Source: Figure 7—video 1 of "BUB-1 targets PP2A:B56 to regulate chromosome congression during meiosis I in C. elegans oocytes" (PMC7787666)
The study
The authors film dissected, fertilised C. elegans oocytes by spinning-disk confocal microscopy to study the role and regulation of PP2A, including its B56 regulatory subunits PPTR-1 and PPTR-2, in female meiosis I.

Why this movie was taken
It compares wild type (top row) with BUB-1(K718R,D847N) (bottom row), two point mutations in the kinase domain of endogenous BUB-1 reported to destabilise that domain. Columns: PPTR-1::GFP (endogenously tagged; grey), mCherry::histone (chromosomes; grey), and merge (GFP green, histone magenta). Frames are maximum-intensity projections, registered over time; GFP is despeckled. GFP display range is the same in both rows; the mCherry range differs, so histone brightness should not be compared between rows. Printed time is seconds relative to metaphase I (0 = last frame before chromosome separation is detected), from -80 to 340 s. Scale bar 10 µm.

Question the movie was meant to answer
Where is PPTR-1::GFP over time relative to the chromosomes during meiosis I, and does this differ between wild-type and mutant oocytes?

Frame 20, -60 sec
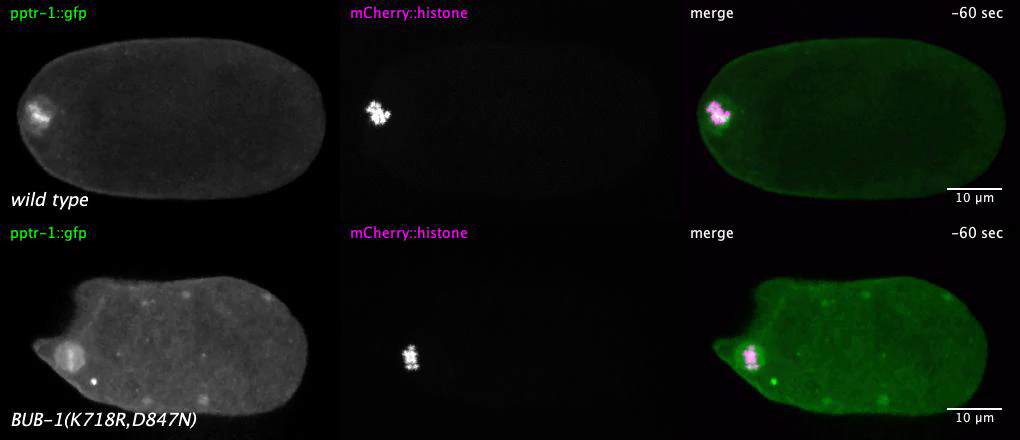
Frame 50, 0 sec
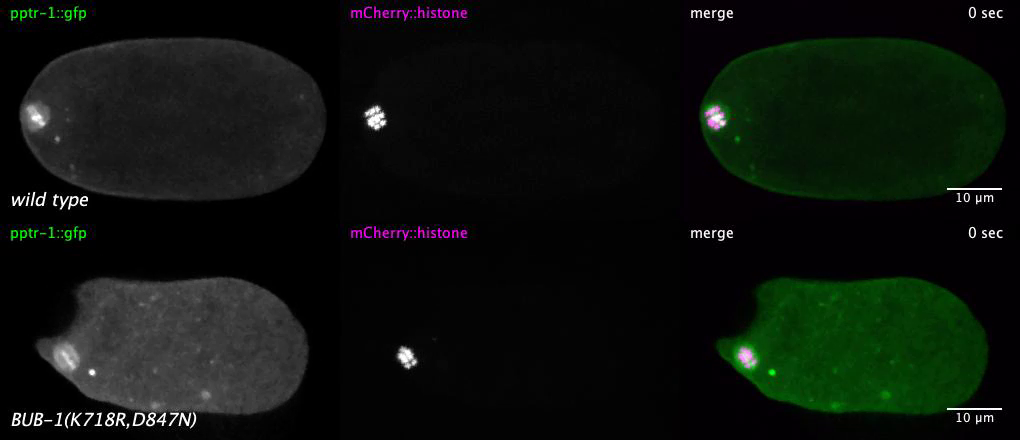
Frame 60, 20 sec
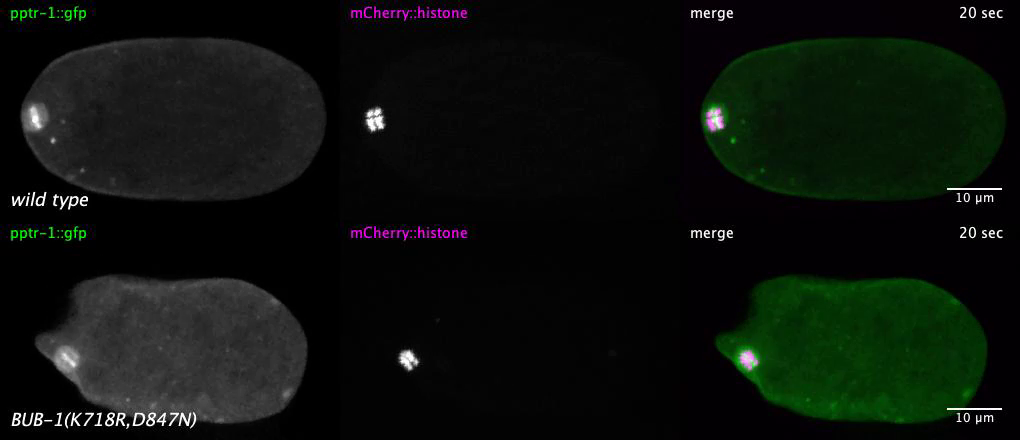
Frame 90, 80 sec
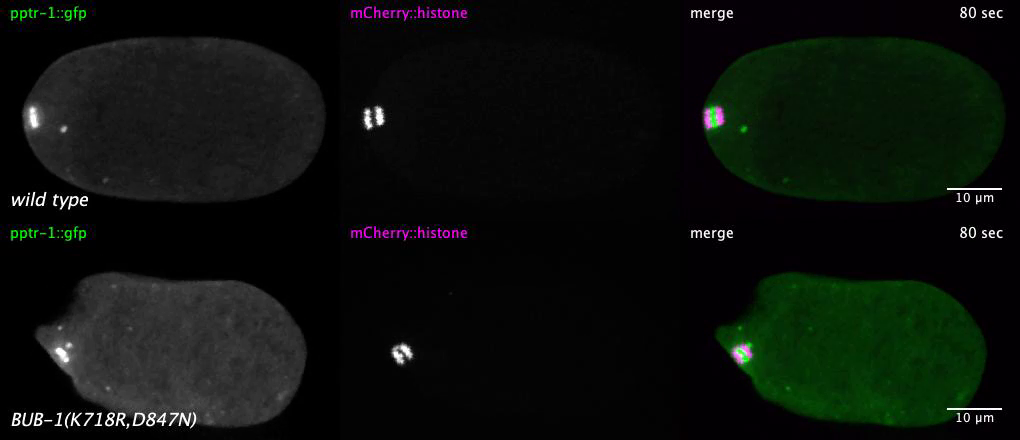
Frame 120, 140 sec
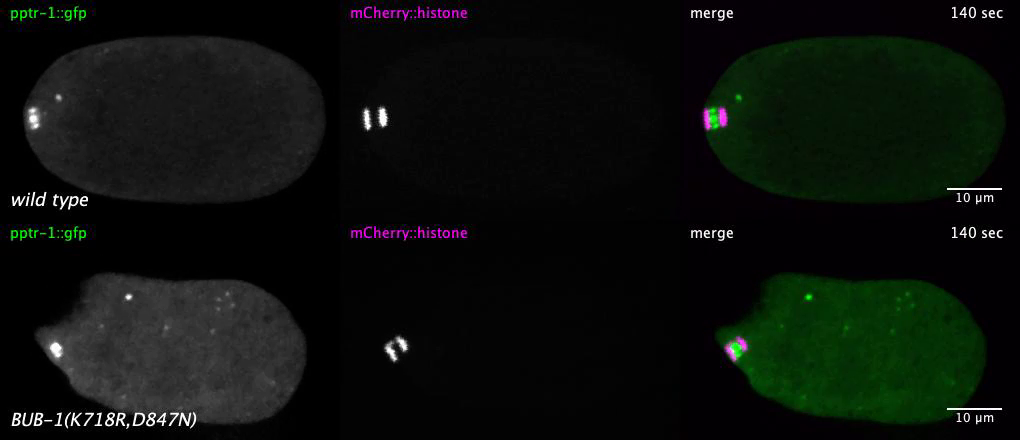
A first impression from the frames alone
The mutant's PPTR-1 deficit shrinks or disappears as anaphase begins. Seen: before separation the mutant line rises about a third less above cytoplasm than the wild-type line and barely stands out from its haze. Between 20 and 60 s it brightens to the display limit while the haze dims, so both midzones then look similarly strong. A fixed recruitment defect would predict a weak line throughout. Inference: PP2A-B56 may load between homologues in two steps, a metaphase step sensitive to the state of the BUB-1 kinase domain and an anaphase-onset step that is less sensitive, for example transfer from the spindle haze or recruitment by another central-spindle protein. Compaction of the rings, or a turn to a more edge-on view, could also raise peak brightness without new protein. Saturation hides whether the mutant catches up fully.

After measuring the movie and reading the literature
Mutant's phosphatase line mostly stands out as haze clears
In the one filmed worm egg with a damaged BUB-1 kinase domain, a phosphatase line between the paired chromosomes starts faint and stands out strongly once they separate, but its amount stays near three quarters of normal while that can still be measured, and the paper already plots a slower convergence of the averages.

Before homologues separate, PPTR-1, a B56 subunit of PP2A, forms a line between them within a spindle-wide haze. The first reader saw a weaker line in an oocyte with a damaged BUB-1 kinase domain that looks similar to wild type once anaphase starts, and suggested a second, less kinase-sensitive loading step.

That step needs photobleaching, which is not available, or a line that gains more PPTR-1 than wild type. The second test did not support it while the display was nearly unclipped in the mutant. In a fixed box on the line, the one mutant oocyte held 0.75 of wild type at -40 s and 0.76 at 40 s. Its 20% gain compares with 18%, 41% and 22% in three wild-type oocytes. A later creep to 0.82 at 60 s goes the other way, but is measured with 38 clipped pixels in the mutant.

What is confirmed is contrast. The mutant's peak is 25-32% low before anaphase, and line minus haze rises from 55 at 0 s to 123 at 60 s, while wild type goes from 115 to 154; they match by 120 s. At matched homologue spacing the contrast deficit is 38% at 8 pixels and small at 10 and beyond, so clock lag is not the whole cause. Haze falls in both genotypes. From 0 to 60 s the mutant line gains about 4,900 units while the rest of the spindle loses about 6,500. Clearing haze, compaction and transfer from haze to line would all look like this; I cannot tell them apart.

The early closing does not repeat in the other two movies of this mutation: PPTR-2 closes only at 100-120 s and PAA-1 not by 80 s. S283A, whose kinase domain is unmutated, also meets wild type late, because wild type falls while its own line stays flat. L282A,V285A and bub-1(RNAi) stay weak.

The source paper already contains the main result. Figure 7-figure supplement 1B plots the mutant mean at roughly two thirds of wild type at 0 s, equal by about 100-120 s and higher later, both curves falling. The text says 'largely unaltered'.

Left open is whether the kinase domain has a modest, phase-specific role, suggested by the published mean and one filmed oocyte. Unclipped 3D stacks, with line and haze measured separately, and photobleaching at onset would decide. I rate interest low.

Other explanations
1. Two-step loading with a kinase-insensitive anaphase step (first reader), about 10%. Needs photobleaching (not possible here) and a line gain larger than wild type. That test came out against it up to 40 s (20% vs 18-41%), weakly for it at 60 s (26% vs 9-22%, clipped). Also against: PPTR-2 and PAA-1 in the same mutant do not close early, and L282A,V285A stays weak in anaphase. Local transfer from haze to line would satisfy part of this idea and is not excluded.

2. View angle, depth or compression of this one mutant oocyte, about 15% as the main cause. For: the oocyte is squashed, its cytoplasm is twice as bright, and its fitted line angle drifts; one wild-type oocyte starts at line-haze 43-51 before its line is edge-on. Against: the paper's mean has the early deficit too. 3D stacks are not available to test it.

3. Clock offset, about 3%. Spacing lags by up to about 20 s, yet a 38% contrast deficit remains at 8 px.

4. Display clipping alone, about 2%. It makes both lines look white after 60 s but not the rise before 40 s.

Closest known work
Nearest: PMC7787666, the source (opened). Same protein, mutant and time course; its plot shows the convergence. What is left as new is only the split into line and haze in single oocytes.
PMC6679583 (opened): wild-type midbivalent rings stretch into rods in early anaphase with BUB-1 at the core. Same ring-to-rod change; no PP2A or kinase-domain mutant in the passages read.
PMC10005782 (opened): the BUB-1 kinase domain, not its activity, recruits HCP-1 and CLS-2 to kinetochores and rings. Same domain, different clients.
PMC10156168 (opened): notes a possible B56 motif in CENP-C, a candidate second recruiter not tested in the passages read.
PMC6138424 (abstract opening only): ring complexes are remodelled under SUMO control and disassemble in anaphase.

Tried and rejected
My first reading, that the deficit closes fully, was withdrawn: it holds for contrast over haze, not for amount in a fixed box. Spliced or repeated frames: none. Clock offset and clipping as sole causes: rejected. A mechanism unique to this mutation: disfavoured, since S283A converges late too (1 oocyte; its line box stays flat, so its rising contrast is haze clearing). A principal-axis line fit gave the same trend as the ridge search. Late mutant spacing (180 s on) discarded because the axis fit flips.

